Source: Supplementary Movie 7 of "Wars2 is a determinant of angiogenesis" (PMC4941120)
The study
The authors ask what wars2 does in blood vessels and the heart, using rats, cultured endothelial cells and zebrafish embryos. In zebrafish they lower wars2 with an injected morpholino and compare the embryos with controls.

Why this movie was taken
It is the control heart, to be compared with a matching movie of a fish given 1 ng wars2 morpholino. The line is most likely Tg(myl7:GFP;flk:dsRed): green marks heart muscle cells (myocardium), red marks endothelial cells, including the endocardium that lines the heart and blood vessels outside it. There is one panel, 512 by 512 pixels, 79 frames, with no printed clock, labels or scale bar. The related still figure shows 5-day-old embryos imaged live by two-photon microscopy; the age, microscope and frame interval of this movie are not stated, nor is the exact control treatment. It appears to be a time series of a live heart rather than a focus series, but the paper does not say so.

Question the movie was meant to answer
In a control heart, how are the red endocardial layer and the green myocardial layer placed relative to each other?

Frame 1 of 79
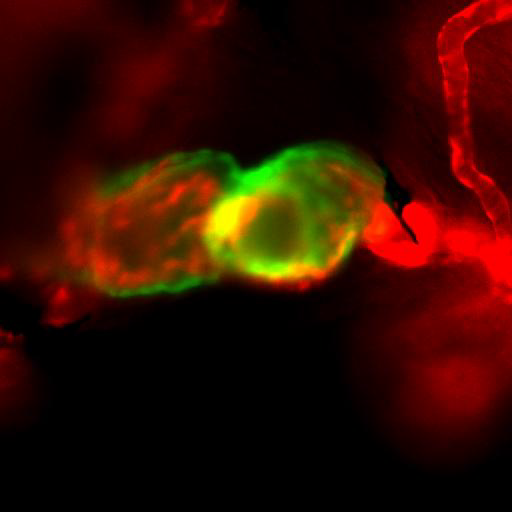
The embryonic zebrafish heart is a two-chambered pump made of two nested sheets: a myl7:GFP myocardium that contracts, and a flk:dsRed endocardium that lines the blood space. Blood normally enters the atrium, crosses the atrioventricular canal into the ventricle and leaves through the outflow tract. In other zebrafish hearts, an extracellular matrix, the cardiac jelly, separates the sheets; between 48 and 96 hours its volume falls in the atrium, while in the ventricle and canal it stays constant and probably spreads thinner (PMC11266798). The endocardium also signals to the muscle to drive trabeculation (PMC5477525). Lowering wars2 should impair mitochondrial translation, so this control sets the reference for how closely the layers normally fit.

Here both chambers are formed and open. The chamber joined to the intensely dsRed-positive vessels is probably the ventricle, with the outflow tract beyond it; its muscle gives stronger GFP, consistent with a thicker wall. The other, probably the atrium, has a thin GFP rim around patchy endocardium. The endocardium lies mostly inside the muscle, with a narrow gap in the atrium. The signals overlap at the constriction between the chambers, probably the atrioventricular canal, and along the lower ventricular wall, where dsRed even reaches slightly outside the GFP. An inner lining should not do that, so a tilted wall, out-of-focus tissue or poor alignment of the two markers probably distorts spacing there. One frame cannot establish the contraction phase.

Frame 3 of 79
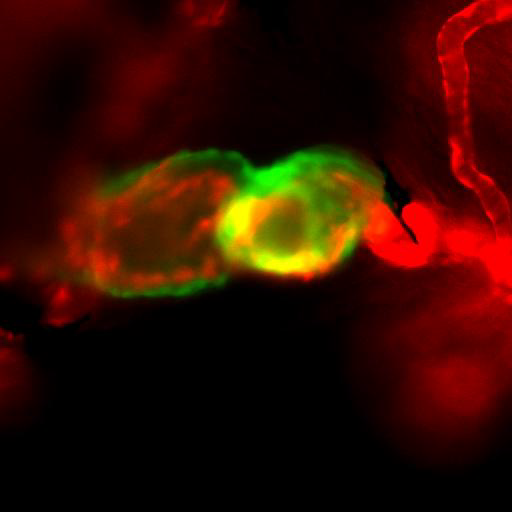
The ventricle has begun to contract while the atrium fills. The ventricle's open lumen shrinks steadily and its walls close in around it, and the atrioventricular canal is drawn toward the outflow tract, whose neighbouring vessels stay in place. The atrium lengthens at its canal end and its lumen enlarges. Opposite changes in the two chambers beside stationary vessels argue for a heartbeat rather than stage drift or a focus series, and suggest that frame 1 lay near ventricular filling or early systole.

Underneath, a calcium rise is probably shortening ventricular sarcomeres after the delay at the canal, while the relaxed atrium is stretched by the moving canal and by venous return. Flow and valve closure are not resolved here.

The ventricular endocardium moves inward with its muscle, with no obvious gap opening. In the stretched atrium, the endocardium forms a clearer lining inside the thin myocardium, still set slightly apart near the canal, perhaps by residual cardiac jelly.

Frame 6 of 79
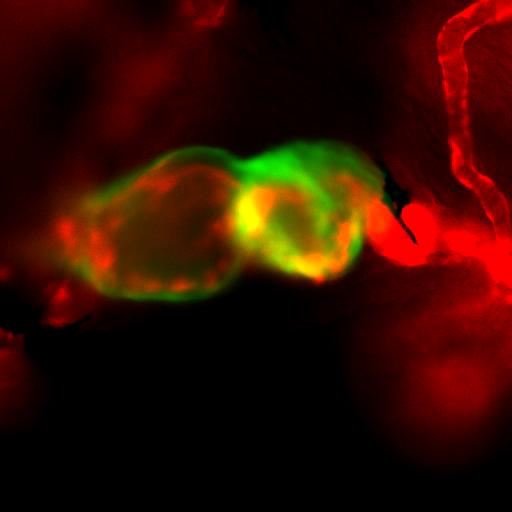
The ventricle finishes contracting and the atrium reaches its fullest, and by the current frame the next atrial contraction is just starting at the inflow. The canal moves toward the outflow tract in shrinking steps, then jumps in the last frame as the ventricular lumen changes from a round space to an oblique oval. In that same frame the atrium's inflow end narrows by about a twentieth and its GFP brightens, while its canal end is still widening. The late ballooning near the canal is therefore probably partly blood pushed ahead of the new contraction, not only venous return, and the same push may help to move the canal. A band of GFP-positive muscle sweeps across the outflow side of the lumen, so the ventricle is probably twisting or tilting through the focal plane, and lumen area alone would be a poor measure of ejection.

The scalloped atrial outline becomes smooth and thin toward the canal, as expected of stretched, still-relaxed muscle. A dsRed-positive projection at its canal end, possibly valve-forming endocardium, loses definition, through flattening or leaving the plane.

The ventricular endocardium still follows its muscle closely. In the atrium, the lining stays set inward of the upper wall near the canal, several times farther than from the lower wall. That separation persists despite stretch, which argues against simple slack and fits residual cardiac jelly, though an oblique view remains possible.

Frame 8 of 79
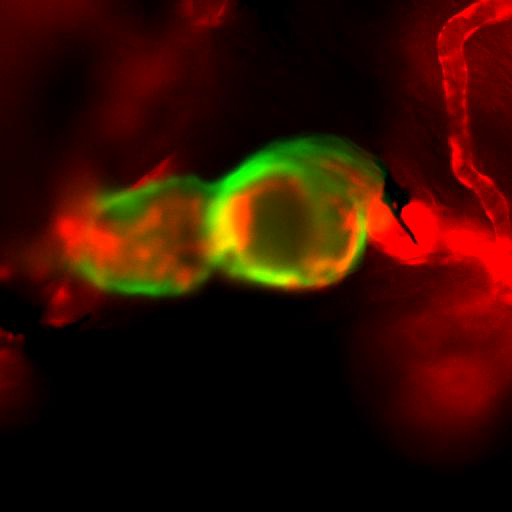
The heartbeat has reversed: the atrium is contracting and the ventricle is relaxing and filling. The atrium first narrows and its myocardium thickens near the inflow, while the lumen beside the canal is still open; that lumen then largely disappears. This order suggests a contraction wave running from the inflow, where the zebrafish pacemaker is known to lie, toward the canal, although the upper atrial wall is briefly blurred by its speed. The canal swings back toward the atrium, and the ventricular lumen becomes large and round, probably through both elastic recoil and atrial ejection.

The relaxing ventricle keeps its endocardium against the myocardium, including a broad dsRed-positive band at the canal that may be valve-forming tissue. In the atrium, the endocardium gathers into patches across the collapsed lumen, probably folded or seen face-on, so layer spacing is best judged when the atrium is full. A dsRed streak outside the shrinking atrial muscle is probably neighbouring tissue rather than detached endocardium.

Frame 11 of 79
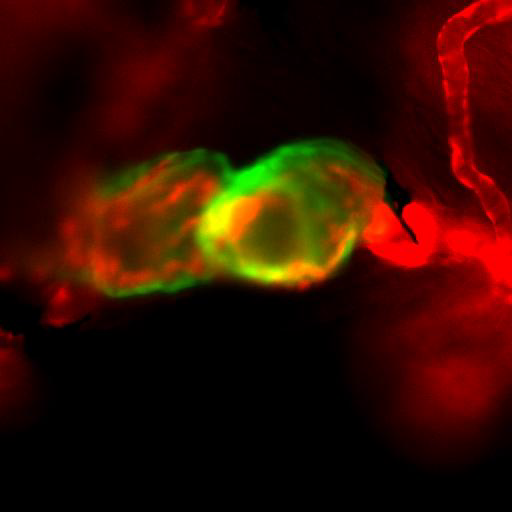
The next beat has begun: the ventricle fills to its limit, then contracts as the atrium relaxes and reopens. The ventricle is still large and round when the upper atrial wall starts to recoil, so atrial relaxation slightly precedes visible ventricular shortening, as expected from conduction delay at the canal. The ventricular lumen then shrinks, and the atrium widens at its canal end and regains a lumen. The heart now resembles frame 1 again, so one cycle takes about ten frames.

The thick GFP/dsRed overlap at the canal bulges toward the atrium as the dsRed-positive wedge beside it tilts. Rising ventricular pressure may be pushing closed valve tissue back, though rotation through the focal plane could look similar.

When the ventricle is fullest, its endocardium lies just inside a GFP line on the outflow side. Near the lower edge of the canal it crosses as a thin strand, leaving a small unlabelled pocket between it and the muscle, perhaps matrix or a space behind valve-forming tissue. In the atrium the endocardium unfolds into strands, close to the lower wall but set inward from muscle near the upper canal, so the gap recurs. The outer dsRed streak stays put while atrial muscle expands across it, supporting neighbouring tissue.

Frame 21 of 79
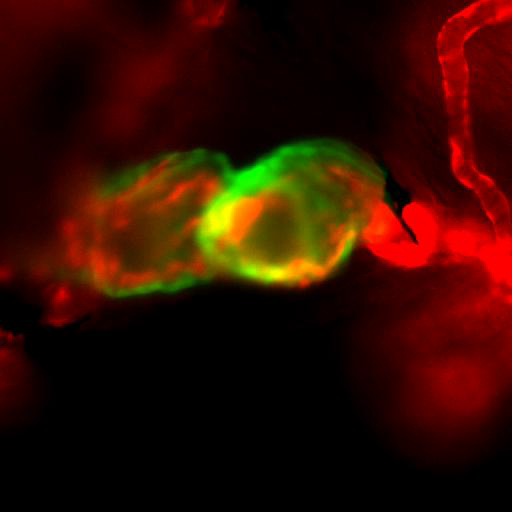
The heart completes one more full beat and returns almost exactly to its earlier state: early ventricular contraction with a reopening atrium. The cycle again takes close to ten frames; without a frame interval this gives no heart rate. The beat is lopsided: the ventricle shortens gradually over about seven frames as the atrium fills, then refills within two to three frames as the atrium empties, consistent with a brisk atrial contraction driving blood through the canal.

The layer arrangement survives the cycle. Ventricular endocardium stays close to its muscle, while in the fullest atrium a thin dsRed-positive lining is set inward from the upper myocardium near the canal, as in the previous beat. That recurrence makes a passing fold unlikely and favours a structural space, perhaps cardiac jelly, although a repeated oblique view would recur too. The small unlabelled pocket beside the lower canal also returns when the ventricle is fullest. The dsRed-positive wedge at the canal again stands upright during filling and tilts as the ventricle contracts, probably as valve-forming tissue loaded by each beat.

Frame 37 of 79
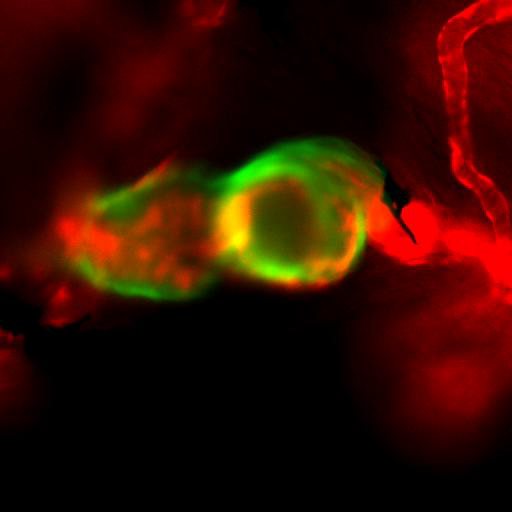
The control heart keeps the same beat of nearly ten frames, with no sign of failing contraction or of the layers separating. The current frame catches atrial systole: the atrium's inflow end narrows while its canal end is still ballooned, then the whole chamber shrinks as the canal swings back and the ventricle rounds up. That order again fits excitation spreading from the inflow, with atrial ejection helping to fill a relaxing ventricle.

The endocardium appears to run ahead of its muscle during this fast refilling: dsRed now lies partly on the atrial side of the canal muscle and outside the lower ventricular GFP. The lead has grown over successive refills, from almost nothing at frame 7 to nearly half a frame here, because dsRed repeats slightly faster than GFP (about 9.7 against 9.9 frames). Two layers of one heart cannot beat at different rates, so the markers were probably recorded on separate passes or clocks, and crossing of the muscle is unlikely. The changing relation also rules out a single two-marker beat replayed throughout.

In the full atrium, where the upper wall hardly moves, dsRed still lies inward of the myocardium near the canal, so mistiming alone does not explain the gap. Residual cardiac jelly remains possible, as does an oblique view. The spacing has not visibly widened, and the lining crumples into patches as the muscle closes.

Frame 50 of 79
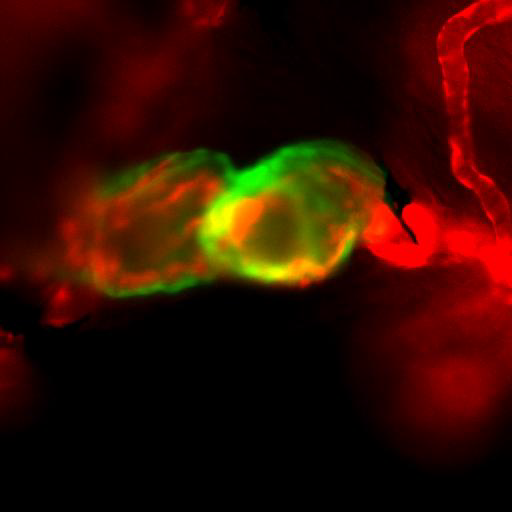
The control heart goes on beating steadily, with no sign of failing contraction or of the layers separating. The ventricle shortens as the atrium fills, then refills as the atrium empties, and the current frame returns to early ventricular contraction. The latest refill comes about nine frames after the last by GFP, a full frame short, but about nine and a half by dsRed. A genuinely early beat should shorten both layers' cycles equally, so the GFP record has probably slipped by about a frame.

That slip brings the markers back nearly into step, and at the latest refill dsRed no longer leads. Its earlier position across the muscle was therefore a timing fault and not a change in the layers.

Layer spacing is unchanged. Ventricular endocardium stays against its muscle, and atrial endocardium lies close inside the lower myocardium but is set inward from the upper wall near the canal. That one-sidedness fits either local residual jelly or an obliquely cut upper wall.

At the canal, the dsRed-positive wedge sits on the ventricular lumen side of the GFP-positive muscle and again tilts as the ventricle contracts. That placement suits endocardial cushion or valve tissue, but no leaflet opening is resolved.

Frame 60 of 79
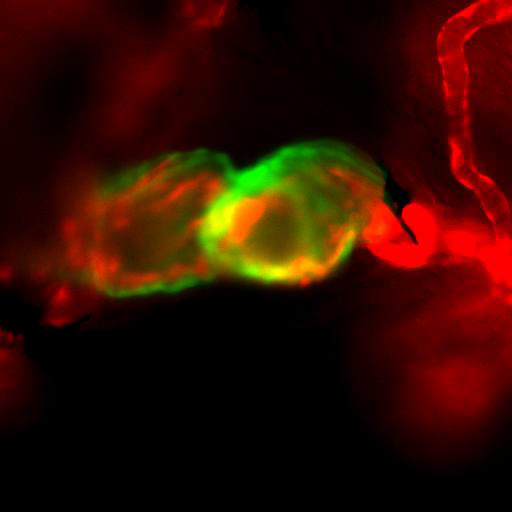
The control heart completes another full beat and returns to the same early ventricular contraction, with both layers arranged as before. This beat takes about ten frames by GFP and slightly less by dsRed, the usual pair of values. The ventricle again shortens gradually while the atrium fills, then rounds up quickly as the atrium empties, so conduction and filling remain coordinated.

Ventricular endocardium moves with its muscle through the slow contraction. The full atrium keeps its dsRed-positive lining inward of the upper myocardium near the canal, and the gap has not widened, leaving both residual jelly and an oblique view possible.

During mid-contraction, a small dsRed-positive spot appears within the narrowing ventricular lumen at frame 52, fades while shifting slightly toward the canal over the next two frames, and is gone at frame 55. The same phase of earlier beats shows no such spot. A fold, trabecula or valve edge carried by the regular motion should recur, so a transient object is more likely, such as a labelled cell or fragment held briefly in the lumen. It stays nearly in place for three frames, which is slow for free flow if sampling is fast, so its identity is open. Its single appearance also shows that the dsRed record is not one beat replayed.

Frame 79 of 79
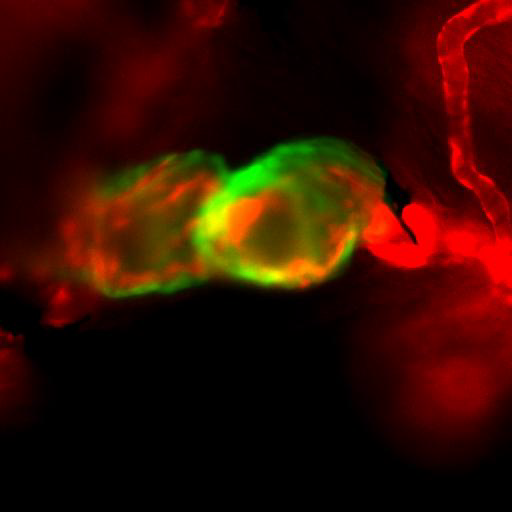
The control heart completes its last beats unchanged, ending in early ventricular contraction with the atrium reopening. The ventricle shortens gradually while the atrium balloons, then refills abruptly as the atrium empties. The cycle stays near 9.7 frames by dsRed and 9.9 by GFP, and the chambers reach the same limits as in the first beats, so contraction has not weakened.

During the fastest refilling, dsRed again lies on the atrial side of the canal muscle and outside the lower ventricular myocardium. Its lead over GFP has grown once more, to about two thirds of a frame at frame 75, so separate recording of the markers explains most of the shift; endocardium is unlikely to have crossed the muscle. A thin dsRed rim, however, lies slightly outside the lower ventricular muscle even when the ventricle is fullest and nearly still. Timing cannot explain that rim; neighbouring dsRed-positive tissue, out-of-focus signal or optical misalignment could.

At slower phases, the ventricular endocardium lies inside or over its muscle and travels with it, whereas the full atrium's lining sits distinctly inward of the upper myocardium near the canal. This control therefore has a nested, mostly closely fitted endocardium with a clear local atrial gap, either residual cardiac jelly or an oblique view. The film alone cannot identify what fills it.

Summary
The control heart is a pair of chambers, each a contractile myl7:GFP myocardium lined by flk:dsRed endocardium. They work in alternation: the ventricle shortens while the atrium fills (frames 1 to 6), and the atrium then empties as the canal swings back and the ventricle refills (frames 7 to 8). Atrial narrowing starts at the inflow by frame 6 and reaches the canal end one to two frames later, as expected if excitation spreads from an inflow pacemaker, although calcium and flow were not recorded.

The dsRed layer repeats every 9.5 to 9.8 frames (mean 9.7). The GFP layer mostly takes 9.9, with about 11 for the first beat and 8.9 between the refills near frames 37 and 46 (mean 9.8). One heart cannot keep two rhythms, so the markers were probably recorded on separate passes or clocks. Their offset drifts by up to about two thirds of a frame at refilling. The drift, and a lumen spot seen only at frames 52 to 54, rule out a single replayed beat. Stroke size stays the same in all eight beats, with no failing contraction or progressive layer separation. Without a frame interval, heart rate is unknown.

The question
The movie answers this partly. Overall, the endocardium lines each chamber inside the myocardium and travels with it through every beat. Spacing is less certain. Ventricular endocardium looks closely apposed to muscle and lies just inside it on the outflow side (frames 9, 19 and 58), except for a small unlabelled pocket beside the lower canal when the ventricle is fullest. The full atrium shows a thin lining set inward of the upper myocardium near the canal (frame 6, recurring later).

At the lower ventricular wall, dsRed lies partly outside GFP in frame 1 but mostly inside or level with it at frame 79. Mistiming explains most of that change, but a thin outer rim remains even when the wall is nearly still, so neighbouring tissue, out-of-focus signal or misalignment also contributes. Overlap cannot prove contact. An oblique section could also alter the atrial gap.

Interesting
1. The atrial gap near the canal is several times wider than at the lower wall. It survives stretch and recurs whatever the offset between the markers, so it may hold residual cardiac jelly. Confidence is low to moderate, because an oblique wall would look similar. In other zebrafish, atrial matrix shrinks between 48 and 96 hours while canal matrix volume holds steady (PMC11266798). A hyaluronan sensor, hyaluronidase treatment and volumetric imaging of a stopped heart could separate these.

2. The ventricular wall moves inward over roughly six or seven frames but outward within two or three. This could mean that filling depends strongly on atrial ejection. The asymmetry is clear in both markers, but its mechanism is uncertain, and sampling slower than the heartbeat could distort or even reverse the apparent motion. High-speed imaging with blood-cell tracking, then optogenetic silencing of the atrium, would test it.

3. A dsRed-positive wedge on the ventricular side of the canal muscle stands upright during filling and tilts during contraction (frames 8 and 11, and again 18 and 21). It may be cushion or valve endocardium loaded by each beat. Confidence is moderate for its identity and low for its function. Fast volumetric imaging with a valve-endocardial reporter and flow tracking could show whether it closes the canal.

